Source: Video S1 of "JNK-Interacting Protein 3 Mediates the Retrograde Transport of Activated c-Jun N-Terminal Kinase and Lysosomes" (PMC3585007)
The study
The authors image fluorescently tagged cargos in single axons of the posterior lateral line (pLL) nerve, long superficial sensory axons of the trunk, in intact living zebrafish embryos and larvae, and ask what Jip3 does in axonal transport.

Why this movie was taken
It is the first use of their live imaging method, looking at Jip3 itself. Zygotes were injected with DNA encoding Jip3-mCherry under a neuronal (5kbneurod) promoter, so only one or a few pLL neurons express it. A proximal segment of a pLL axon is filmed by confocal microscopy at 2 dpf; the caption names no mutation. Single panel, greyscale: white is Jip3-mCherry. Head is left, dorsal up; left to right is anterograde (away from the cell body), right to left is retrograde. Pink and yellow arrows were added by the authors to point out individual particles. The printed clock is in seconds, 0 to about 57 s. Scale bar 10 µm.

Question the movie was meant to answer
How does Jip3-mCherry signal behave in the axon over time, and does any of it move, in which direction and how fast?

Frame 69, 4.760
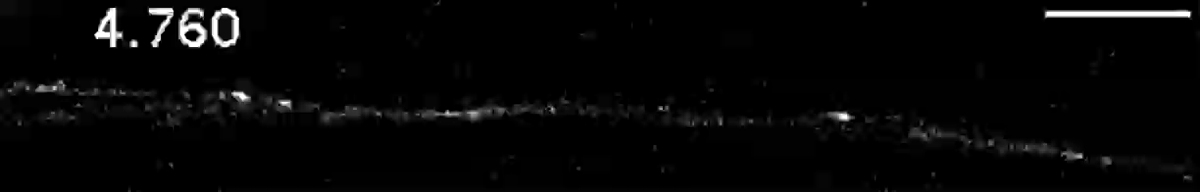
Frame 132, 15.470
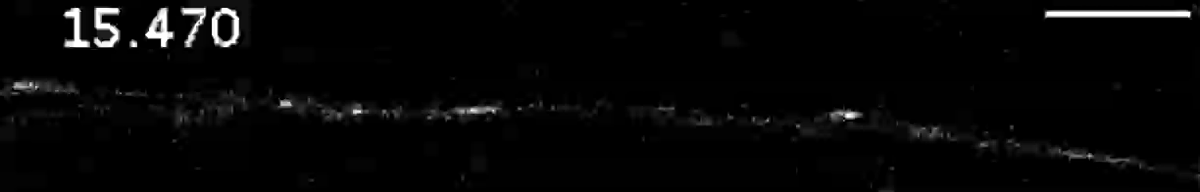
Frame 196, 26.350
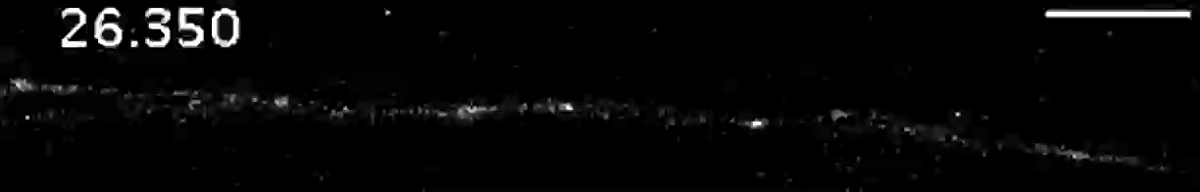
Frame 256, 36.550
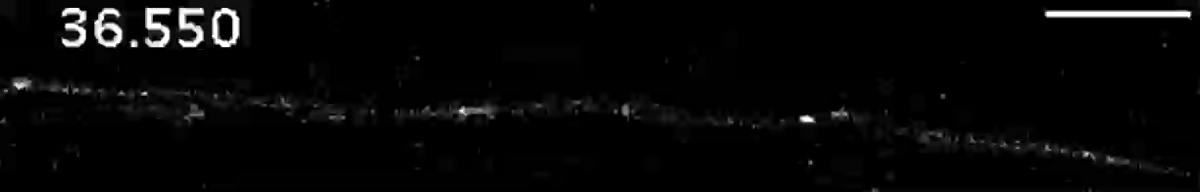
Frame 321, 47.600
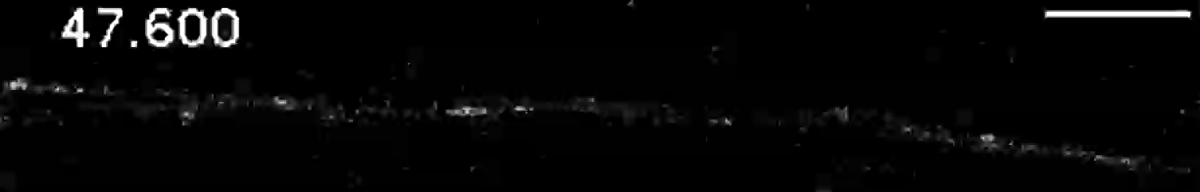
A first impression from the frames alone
Jip3 travels in both directions on compact carriers in one axon, alongside Jip3 that stays held. Seen: one bright Jip3 spot goes from about 10 to about 82 µm along the field toward the terminal in 57 s (about 1.3 µm/s including halts). Another goes from about 60 to about 33 µm toward the cell body in runs and halts. The long patch and several spots stay in place, so the axon is not sliding. Established: these speeds are in the range of kinesin-1 and dynein transport, and JIP3 can bind both. Inference: Jip3 rides motor-driven cargo both ways. The outward carrier is brighter and pauses less than the inward one, so the two may be different cargo or motor states of the scaffold.

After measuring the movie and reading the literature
Jip3 carriers move both ways in one axon
In a living zebrafish nerve fibre, one spot of the scaffold protein Jip3 runs outward and another runs back toward the cell body past Jip3 that stays put, as the authors reported; in the one meeting between these two spots they move outward together for about a second before parting.

Jip3 is a scaffold that can bind motors for both directions of axonal transport. The first reader saw one Jip3 spot run outward and another run inward past Jip3 that stayed in place. The pixels bear this out for one carrier each way. In a kymograph straightened along the axon the outward carrier goes from 10.8 to 81.3 µm at a net 1.25 µm/s, paused 13% of the time; the inward one goes from 61.6 to 33.3 µm, paused 45%. Held marks at 33.5, 59 and 76 µm stay within about 0.6 µm, so the axon is not sliding, though one 'held' spot leaves at 48 s.

Jip3 moves both ways in 3 of 3 Jip3 movies. Which motors or cargo are involved is untested here. That the two carriers differ in kind is not supported: it rests on one carrier each, and elsewhere the strongest Jip3 track is retrograde.

This is the authors' own result. The movie was made to show it, and they give mean speeds of 1.60 and 1.35 µm/s from seven larvae, stills and a kymograph. The finding is therefore ordinary.

One event is not described in the passages I read. The two carriers stall near 47-49 µm at 30-31 s, join, and a single spot moves outward to about 50.4 µm until 32.8 s; then they part and the inward carrier retraces its path. A two-spot fit finds little left at the inward carrier's stall site while the joint spot is away (amplitude 33-54 during the stall, 0-21 afterwards), so optical overlap of a simple pass is unlikely. The Fig 1L stills match this movie but sit on either side of the joint run.

Evidence against a general rule is plain. By the same measure, the inward particle is displaced 23 px here, 9.6 px at one S8 crossing, and 0.0-0.9 px at the other four. The crossing printed in Fig 1M shows no visible displacement. The inward carrier also reverses unaided at 49.5 s. Joint brightness does not settle the matter, since the outward carrier alone once reached the same level, and transfer of Jip3 is not shown. So physical engagement is about 55% likely and coincident self-reversal about 35%, from one event.

Direction change after a head-on collision in COS-7 cells and shared pausing of axonal vesicles are already published. What would be left as new is a single such meeting of Jip3 carriers in a living axon.

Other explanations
1. Axon sliding: excluded; carriers move oppositely while held marks stay.
2. Diffusing free mCherry or noise: excluded for the spots by continuous 54-56 s tracks; no free-mCherry control exists among the movies.
3. Two overlapping axons: a faint second line runs below the bright one at the left end. The meeting lies in the single-line stretch, but unresolved neighbouring fibres are possible.
4. Coincident self-reversal at the meeting: about 35%. With one to three forward excursions in 52.5 s, the chance of one falling in a 0.5-1 s window is about 1-6%, judged after the event was noticed, so only a rough guide; the clean crossings favour this rival.
5. Optical overlap of a simple pass: under 10%; the fit leaves little at the stall site while the joint spot is away.
6. Partial fusion and splitting with Jip3 exchange: not excluded, not shown.
7. Pauses set by axon shape rather than held Jip3: not separated. Pauses fall on brighter static sites more than chance (mean rank 0.67 against 0.43, p about 0.01, 8 pauses, exploratory), but three of the eight are at sites of average or low brightness.

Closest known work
PMC3585007 (source, opened): same movie and same claim, averaged over 7 larvae. It covers the finding; nothing new is left except the meeting.
PMC10645962 (opened, passages): nearest to the meeting. In COS-7 cells a paired cargo changed direction on a head-on collision, and paired cargos moved together. What differs: not an axon, not Jip3, not in a living animal. What is left as new is a single such event for Jip3 carriers in an axon.
PMC3103415 (opened, passages): two kinds of axonal vesicle travel together, share pause sites and pause more on meeting; cultured rat neurons, one image per 10 s.
PMC6718271 (opened, passages): same Jip3-mCherry construct in pLL axons at 30 hpf; Jip3 moves with Ret51 only retrogradely, which bears on different cargo by direction.
PMC10662051, PMC12772503 (abstracts only): vesicle reversals without regulators; a Drosophila JIP3/4 complex for dense core vesicles.

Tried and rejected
Outward carrier brighter and steadier as a rule: rejected.
Jip3 transfer at the meeting: not established.
Repeat of the carry: same measure at five other crossings. Second S8 crossing 0.2 px (jitter 4.1 px, so weak), S10 crossings 0.0, 0.9 and 0.0 px. First S8 crossing 9.6 px forward after a stall; the S8 scale was not measured, so it stays a weak candidate. I had earlier called it too small to count; the tracked value is larger than that. S8 has about 0.4 s per frame and S10 was read at every second frame, so a one-second carry would span only a few frames there. The S10 crossings were tracked in the lysosome channel, not Jip3.
S4 (two axons) and S6 (inserted still frames) were not scored for crossings.

